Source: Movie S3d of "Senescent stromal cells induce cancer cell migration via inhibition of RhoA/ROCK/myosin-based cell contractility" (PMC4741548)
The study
The authors expose T47D human breast cancer cells to medium conditioned by senescent human fibroblasts (made senescent with bleomycin). They test what the secreted factors do to cell shape and movement, and what part microtubules, actin and RhoA/ROCK/myosin play, using drugs.

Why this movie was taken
It belongs to a set comparing single cells in senescent conditioned medium, fresh medium, and conditioned medium with a microtubule drug. If the identification is right, this cell is in conditioned medium plus 1 µM taxol, which stabilises microtubules. Phase contrast, 10x objective, no fluorescent marker. One panel, cropped around one cell; a neighbour may enter the field. One frame every 15 min for 36 h; the printed clock runs from 00:00 to 36:00 h. Cells were placed in the test medium 24 h before filming. No scale bar visible.

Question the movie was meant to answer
How do the cell's shape, any extensions and its position behave over 36 h in this condition?

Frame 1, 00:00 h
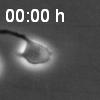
T47D cells come from a luminal breast carcinoma and normally grow as compact epithelial islands held together by E-cadherin. Their shape reflects a balance: microtubules and actin polymerisation support outgrowth, adhesions anchor it, and RhoA/ROCK-driven myosin pulls the cortex back in. Factors secreted by senescent fibroblasts could shift that balance. If this is the taxol condition, the experiment asks whether extensions and movement need microtubules that can still grow and shrink, since taxol locks them into stable, often bundled polymers.

After 24 h in its medium, this cell is already strongly asymmetric. A long, smooth process leaves one corner of the compact body and runs out of the field, so its tip and full length are unknown. A second, much shorter point projects from the same side, and the edge between the two is drawn into a concave arc, as expected of a cortex under tension between two anchored points. The opposite side is rounded, with no broad lamellipodium. The process is phase-dark, so it is probably dense with cytoplasm and perhaps packed with microtubules, like a neurite, though nothing here labels them. The bright halo suggests a fairly thick body. A neighbour lies close by, at the edge of the field. One frame cannot show whether the process is growing, stable or a retracting tail.

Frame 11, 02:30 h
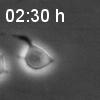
The cell is emptying its long process, so this extension is not a fixed structure. Until about 01:15 the process still runs out of the field as a thick rod. By 01:45 its thick part has shortened and only a faint strand continues outward, and by 02:30 it is a short, tapered, bent stub that is thicker near the body. Cytoplasm has therefore drained back toward the body, probably under actomyosin tension. The strand still marks the old path at 02:30, so the distal part need not have let go; it could be a very thin remaining segment or a retraction fibre, and its end lies outside the field.

The short second point has also been drawn in, leaving a faint thread, and the edge between the two anchors has become rounder, which supports the earlier tension reading. On the opposite side the cell has made a small point by 02:30, perhaps a new adhesion, while the body has shifted only slightly that way. If taxol is present, stabilised microtubules did not prevent shortening; the bend could be buckling of stiff bundles, but that is a guess.

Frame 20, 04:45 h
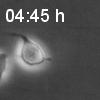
The cell reverses course: it finishes draining the long process, then fills it again along nearly the same path. The stub is shortest and thick at 03:15 to 03:30, with only barely visible traces of the strand beyond it. At 03:45 a thin dark line runs along that path again, and by 04:30 the process is longer and thicker at its base. This quick return along the old line suggests that a thin strand stayed attached and guided new growth or refilling with cytoplasm.

Between 04:00 and 04:30 the body shifts toward the process by roughly a quarter of its width and turns brighter and rounder, as expected if the cortex contracts. The opposite point, briefly a blunt foot around 03:30, stays nearly in place and is drawn into a thin stalk. This supports an adhesion there, now acting as a tail while tension pulls the body the other way. If taxol is present, re-extension evidently remains possible, perhaps by actin-driven protrusion or by sliding of stable microtubules, though neither is visible here.

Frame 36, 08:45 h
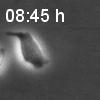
The cell switches from rounded to spread, elongating between its two anchored ends while hardly moving overall. Until 06:00 the body stays compact and bright-rimmed, and the long process narrows to a thin neck at its base, consistent with cortical contraction winning over adhesion. Both attachments hold, and from 06:45 the body stretches along the line between them. By 07:30 it is longer and darker, with less internal brightness, so it has probably flattened.

Cytoplasm also appears to move into both ends. The process base thickens into a dark wedge, and by 08:45 the process is stout, with its visible tip inside the field. The opposite stalk is absorbed into a broad, blunt foot, with only a faint thread beyond it. That end is therefore a site of spreading, and my earlier label of "tail" was premature.

Relaxed myosin tension or stronger adhesion could explain the switch. If taxol is present, it does not prevent polarised elongation, but two opposed anchors would leave the cell without a clear front.

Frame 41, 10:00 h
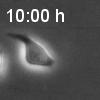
The cell contracts from its stretched form into a rounder body, then begins to spread again at a new point, so the elongation at 08:45 was only a phase of a cycle. From 09:00 the body shortens and moves away from the long process by roughly a quarter of its width. The process base is drawn out into a longer dark neck, which suggests that attachment at the far end is holding.

By 09:30 cytoplasm has gathered in the proximal process while the distal part thins. By 09:45 only a short, thick segment with a faint strand remains, yet by 10:00 the process reaches its former length. Such rapid refilling along the same path supports a persistent attached strand better than complete withdrawal and fresh outgrowth.

The blunt foot narrows, rounds off, and is replaced by a point nearer the earlier thread, probably a shifted adhesion. Alternating actomyosin contraction and protrusion could drive this; if taxol is present, stabilised microtubules do not freeze the cycle.

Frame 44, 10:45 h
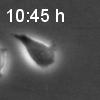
The cell exchanges its narrow point for a broad spreading edge, so for now it resembles a migrating cell with a front and a tapered tail. At 10:15 the point pushes out into a small dark knob, a brief protrusion mostly drawn back by 10:30. By then the edge has widened into a blunt end with two corners, and by 10:45 it is broad and rounded, with a faint irregular patch at one corner. The weak halo there suggests a thin margin, probably an actin-driven ruffle or small lamellipodium, though phase contrast cannot identify actin.

The flank beside the neighbour straightens obliquely, turning the body into a teardrop and shifting it slightly toward the broad end. The process keeps a thick, dark base while its visible tip shortens modestly, perhaps as cytoplasm drains toward the body. My earlier suggestion that two anchors would prevent a clear front was too strong, but the process still restrains the cell, and no sustained travel has followed yet.

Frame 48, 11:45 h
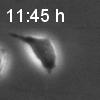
The cell loses its front-like edge and returns to stretching between two ends, so the migratory shape at 10:45 was brief. By 11:00 the faint corner patch is gone and the body has rounded into an oval. Its base pulls away from the long process, which narrows to a thin neck with a dark swelling beyond it. By 11:15 the neck is a thick wedge again. This pinch and refill within 30 min suggests that cortical contraction moves cytoplasm along a process still held at its far end.

From 11:15 the body lengthens. The opposite end darkens and narrows, and by 11:45 carries a small point, probably a new adhesion. The earlier patch site briefly loses its sharp halo at 11:30, then becomes a shoulder, hinting at renewed weak protrusion there. The process is now slender and reaches slightly farther than at 10:45. Protrusion sites keep changing while this process persists, so the cell reshapes with little net travel. If taxol is present, this remodelling continues despite stabilised microtubules.

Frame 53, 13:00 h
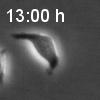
The cell holds its stretched shape for the whole interval, with adhesion and contraction roughly balanced at its two ends. Its body bends between them: the flank toward the neighbour becomes a smooth concave arc and the opposite flank bulges, as expected if tension pulls a free edge taut between anchored ends.

The long process still exchanges material with the body. Its base is broad at 12:00, narrows to a neck with a dark distal part at 12:30, then refills by 12:45 and is a thick, even rod by 13:00. Its tip moves little, so cytoplasm probably shifts along a held process, driven by cortical contraction, rather than new length being added.

The opposite end stays dark and puts out small feet that come and go. The point of 11:45 is gone at 12:00, a faint, hooked foot shows at 12:15, the end is blunt at 12:30 and 12:45, and a thin-necked foot stands at 13:00 almost where the point lay at 11:45. Either an adhesion lasts there, too thin to see in between, or the end repeatedly probes the same spot. If taxol is present, this local reshaping continues with almost no travel.

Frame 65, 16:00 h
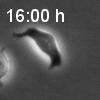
The cell keeps its stretched, curved form for another three hours and confines most of its activity to the two ends, so adhesion now balances contraction for longer than in the earlier cycles. The flank toward the neighbour stays concave, as expected of a cortex still under tension.

The main change is at the base of the long process. It swells by 13:30 and becomes a dark shoulder by 14:00. From this shoulder a small spike projects outward at 14:15, is gone at 14:30, and projects again at 15:00. The shoulder merges into a broad wedge by 15:30 and stands out again at 16:00. Because it bulges sideways, off the process axis, and sends out the spike twice, local actin-driven protrusion probably contributes; my earlier account of cytoplasm shuttling along the process is incomplete here. The process tip shifts only slightly while its distal part thins.

The opposite end absorbs its small foot, shows a faint spur on its outer side at 13:30 to 13:45, then alternates between blunt and pointed, splaying into two corners by 15:30, probably by testing new adhesions. At 15:45 the convex flank also carries an angular corner with a gap in its halo, closed again by 16:00, so brief thin spreading is possible there too. If taxol is present, protrusion persists but does not become sustained travel.

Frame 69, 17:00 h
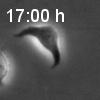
The cell spreads on its convex flank, between the two anchored ends, so activity is no longer mostly at the ends. After the brief corner of 15:45 this flank is smooth and bright-edged again at 16:15. From 16:30 it pushes outward, away from the neighbour, and by 17:00 it forms a broad corner with a much weaker halo. That suggests a thin, spreading margin, probably driven by actin polymerisation. The concave flank follows slightly, giving the cell a crescent-like form with a possible front facing sideways and two trailing arms.

The arms probably supply some of the cytoplasm. The opposite foot loses its two corners and narrows into a curved, dark taper, while its tip moves little. The long process shortens slightly by 16:15, then its base and shoulder merge into a smooth wedge, with the tip nearly back in place by 17:00.

If taxol is present, the cell can still shift its protrusion site; whether travel follows remains open.

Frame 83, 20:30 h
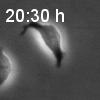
The cell does not turn its sideways protrusion into sustained travel; instead it keeps the convex corner open for some three hours and reorganises the arm that had persisted longest. The convex flank regains a sharp halo along most of its edge by 17:30, while the corner stays weakly outlined, with a clear gap at 17:45 to 18:00. It is less open around 18:30 to 19:15, then the gap widens and the corner juts outward again from 19:30 to 20:15, before the halo closes over a rounded corner at 20:30. Thin, probably actin-driven spreading thus came in bouts and stalled, leaving the body only slightly farther from the neighbour.

A shoulder at the base of the long process appears at 17:15, smooths by 18:00 to 18:15, then returns at 18:30 and grows outward into a dark elbow by 20:00. From 19:30 to 20:15 the edge between elbow and corner is a deep concave arc, as expected of cortex under tension between two held sites, and it flattens when the corner closes. The distal arm bends around the elbow and, with some back-and-forth, ends closer to the body. The elbow probably combines local protrusion, perhaps with a new adhesion, and cytoplasm drawn from the thinning tip, whose anchorage may be slipping. The opposite foot also remodels: its hooked tip straightens, and a small side spike stands out at 20:30.

If taxol is present, stabilised microtubules do not keep this arm straight, but the shape changes still yield little displacement.

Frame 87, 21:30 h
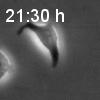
The cell reopens a weak protrusive site on its convex flank, where the flank meets the base of the long process, while keeping both arms. The flank's halo fades at this corner by 20:45 and stays broken through 21:30, suggesting a thin margin, probably an actin-driven ruffle or small lamellipodium. Between the corner and the elbow, the edge draws into a clear concave arc by 21:30. That fits a cortex under tension between two held sites, supporting the idea that the elbow is anchored, although the clock overlay hides part of its outer edge.

The process tip reaches outward briefly by 20:45, but by 21:30 the end-to-end span is about as before. The opposite foot absorbs its side spike and becomes a smooth, curved, slightly thicker taper, so that spike founded no new arm. From 21:00 the cell and its neighbour shift the same way, so stage drift could explain much of the apparent displacement. If taxol is present, protrusion sites still turn over without clear migration.

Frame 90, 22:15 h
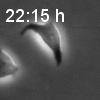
The cell mostly holds its two-armed crescent while the bend in the long process relaxes. The sharp elbow opens into a smoother, shallower curve by 22:15, and the process becomes more even and less dark there, yet the distance between the two arm tips hardly changes. Cytoplasm held at the elbow has therefore probably spread along the arm, and any adhesion there may be loosening, so my earlier case for a firm elbow anchor is weaker.

The opposite foot, blunt at 21:30, narrows to a finer point, perhaps as its margin draws in around a remaining adhesion. The convex corner keeps its weak halo without advancing clearly, so protrusion there is not producing travel.

The cell and its neighbour shift together, including a small backward step at 22:00, which supports stage drift. The neighbour also remodels, its rounded edge sharpening into a point. If taxol is present, it leaves this cell able to reshape locally.

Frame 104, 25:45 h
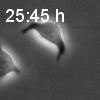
The cell keeps its two arms but shifts cytoplasm within each, and its body bows slightly further from the neighbour without real migration. The long process thickens and straightens by 24:00 to 24:30, then thins distally by 25:15, with a dark bend standing out again. Its tip ends close to where it began, so this looks like filling and draining of a held arm, and the elbow is a recurring feature even if its adhesion is uncertain.

The opposite foot now develops an elbow of its own. Its base swells outward into a dark shoulder while the distal part narrows and bends; its tip draws in modestly, shortening the span a little. Local protrusion plus partial slippage or contraction could explain this.

The convex corner's halo closes, weakens and closes again, then is faint by 25:15 as the body broadens there, suggesting intermittent, probably actin-driven spreading. The concave flank deepens, consistent with tension between the arms. If taxol is present, the cell still remodels without a lasting front.

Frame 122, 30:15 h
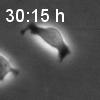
The cell ends the weak spreading on its convex flank and puts its activity back into the two arms, which repeatedly empty and refill. By 26:30 that corner has a sharp halo again, and the edge there draws into a hollow beside the long process. The body narrows into a spindle and sits slightly closer to the opposite foot, while the neighbour's tip hardly moves, so this is probably not drift.

The long process swells into a wedge at 27:15 and splays into two points at 27:30. It carries a side spike at 28:00 to 28:30, thins by 28:45, then by 30:15 bulges at an elbow beyond which a narrow neck leads to a dark knob. Its tip ends almost where it began, suggesting cytoplasm moving along a held arm plus local, probably actin-driven protrusion.

The opposite foot cycles faster. It is a thread at 26:15 to 26:30, a stout arm at 26:45, a thin neck with a small end knob at 27:00 to 27:30, a filled taper at 27:45, and a thread beneath a dark bulge at 28:00 to 28:15. It is filled again by 28:45 and splays into two points by 30:15. Filling and draining within an hour or so while the thread persists is what an attached strand would allow, so the slippage I suggested there was not progressive; the span has slightly lengthened. If taxol is present, the cell remodels both ends without either leading.

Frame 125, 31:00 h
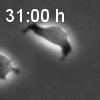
The cell bows slightly outward, away from the neighbour, while its two arm tips stay almost in place. The convex flank steps out mostly between 30:45 and 31:00. The neighbour shares part of this step, and at 30:15 both cells had stepped the other way, so much of it is probably stage drift; what remains is a bulge of about a tenth of the body's width. By 31:00 the flank has an angular shoulder with a broken halo near the opposite foot, suggesting renewed thin, probably actin-driven spreading; one frame cannot show whether it will last.

The opposite foot resolves its two points. Its outer corner rounds into a dark bulge and follows the body, while the point nearer the neighbour thins to a faint bent strand, probably still attached and resisting the pull. The long process keeps its elbow, while its neck and terminal knob even out into a taper, as if cytoplasm redistributes within the arm. If taxol is present, the cell still opens protrusive sites without leaving its anchors.

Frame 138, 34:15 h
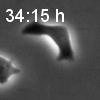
The cell turns from a bowed spindle into a thin right-angled form, as a third site on its convex flank probably becomes anchored. The shoulder at 31:00 did not last: the flank is smooth and sharply haloed by 31:30, and change is slow until 32:30. By 33:15 the flank is angular again, and by 33:45 it has a pointed corner with a gap in its halo, suggesting thin, probably actin-driven protrusion. By 34:15 nearly straight edges run from this corner toward both arms, as expected of cortex pulled taut between adhesions, while the concave flank draws in toward it.

The body narrows and darkens as both arms thicken, so it has probably flattened and moved cytoplasm into them. The long process fills into a broad wedge, absorbing its neck and elbow, with its tip held. The opposite foot splays into two corners by 34:15, one near the earlier strand's tip, supporting a lasting adhesion there. If taxol is present, the cell still spreads and adds a third corner, with little net travel.

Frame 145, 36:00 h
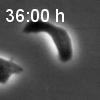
The cell releases its third corner and relaxes from a right angle into a smooth crescent, so any adhesion there was probably short-lived, weaker than my last note suggested. The corner blunts from 34:30 to 34:45 and is a rounded shoulder by 36:00. The taut edge between it and the opposite foot becomes convex, and that arm thickens slightly, as if tension eased and cytoplasm redistributed. The body stays almost as dark as the arms, so the cell probably remains flattened along its whole length.

The opposite foot holds its two corners until about 35:15, then rounds off by 35:45 with almost no shortening, so its splayed adhesions probably resolved without detachment. The long process keeps its tip nearly in place while staying a thick, dark wedge with a stronger bend.

Over 36 h the cell repeatedly remodels two persistent arms, with little sustained travel. If taxol is present, stabilised microtubules permit elongation and local, probably actin-driven activity, but this cell alone cannot show whether taxol limits migration; that needs the matched conditions.

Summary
This T47D cell balances protrusion and adhesion against cortical contraction, probably through actin polymerisation and actomyosin tension, though neither is labelled. At 00:00 it has a compact body and one long process. It drains most of the process by 02:30–03:30, then refills it along nearly the same path by 04:30. It stretches between two ends by 08:45, contracts and refills its process again by 10:00, and briefly forms a broad, front-like edge at 10:45.

From about 11:45 it mostly stays elongated between two arms that repeatedly fill, thin, bend and splay. By 17:00 it is a crescent, and thin spreading on its convex flank comes and goes in bouts (15:45, 17:00–20:15, 20:45 onward) until 33:30–34:15, when a third corner forms. This corner relaxes into a smooth crescent by 36:00, with the whole cell dark and probably flattened.

The body ends roughly four-fifths of a starting body length from its origin, and most of that shift falls between about 06:00 and 18:00, without a lasting front. Both tips have crept too, so "held" in the notes describes short intervals. Cell and neighbour also jump back and forth together by up to about a tenth of a body length between frames, which is stage movement; part of the slow shift may be drift as well.

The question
Shape is clear: the cell changes from a compact body with a process (00:00) to a two-armed crescent (17:00, 25:45, 36:00). Extensions persist as structures but repeatedly shorten, refill and bend (02:30, 04:30, 10:00, 28:00, 30:15). Position changes slowly and little. The early process tip lies outside the field, and there is no scale bar.

The companion movies help with the condition. File order places this movie after a long-processed, travelling cell, a round immobile cell and a rounded, spiky immobile cell, which fit conditioned medium, fresh medium and nocodazole, and before a retracted, branched cell that fits latrunculin. Conditioned medium plus taxol is therefore very likely here. On that reading, this cell resembles the conditioned-medium cell in making long processes and bodily shape changes, but that cell travels about three times as far in 32 h (if magnification is equal), while the fresh-medium and nocodazole cells stay compact and nearly still. This suggests that taxol leaves elongation possible and restricts travel. It agrees with other cells, where much lower paclitaxel mainly made them pause more often (PMC3248193). With one cell per condition, it remains a suggestion.

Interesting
1. Arms refill rapidly along their old paths: the long process at 02:30–04:30 and 09:30–10:00, the opposite foot within about an hour at 26:30–28:45. A surviving attached strand may guide cytoplasm or new growth, and failure to release such strands could be what restrains the cell. Moderately confident about the refilling, not about the restraint; image membrane, tubulin and paxillin together, then cut the strand with a laser.

2. The cell shows no obvious mitotic rounding or division in 36 h. If taxol is present, it may have stopped in interphase or slipped out of mitosis before filming, as cancer cells can under paclitaxel (PMC5017606). However, no division is apparent in the three companion cells either, so slow cycling is at least as likely. The cause is unknown; use FUCCI, DNA staining and EdU across conditions.

3. The crescent keeps its concave side toward the neighbour, while flank protrusions open on the far side (17:00, 19:30, 34:15). Contact or local signals might suppress protrusion there, but tension between the arms alone could explain the concavity. Low confidence; compare many isolated and paired cells, with an actin reporter and myosin inhibition.

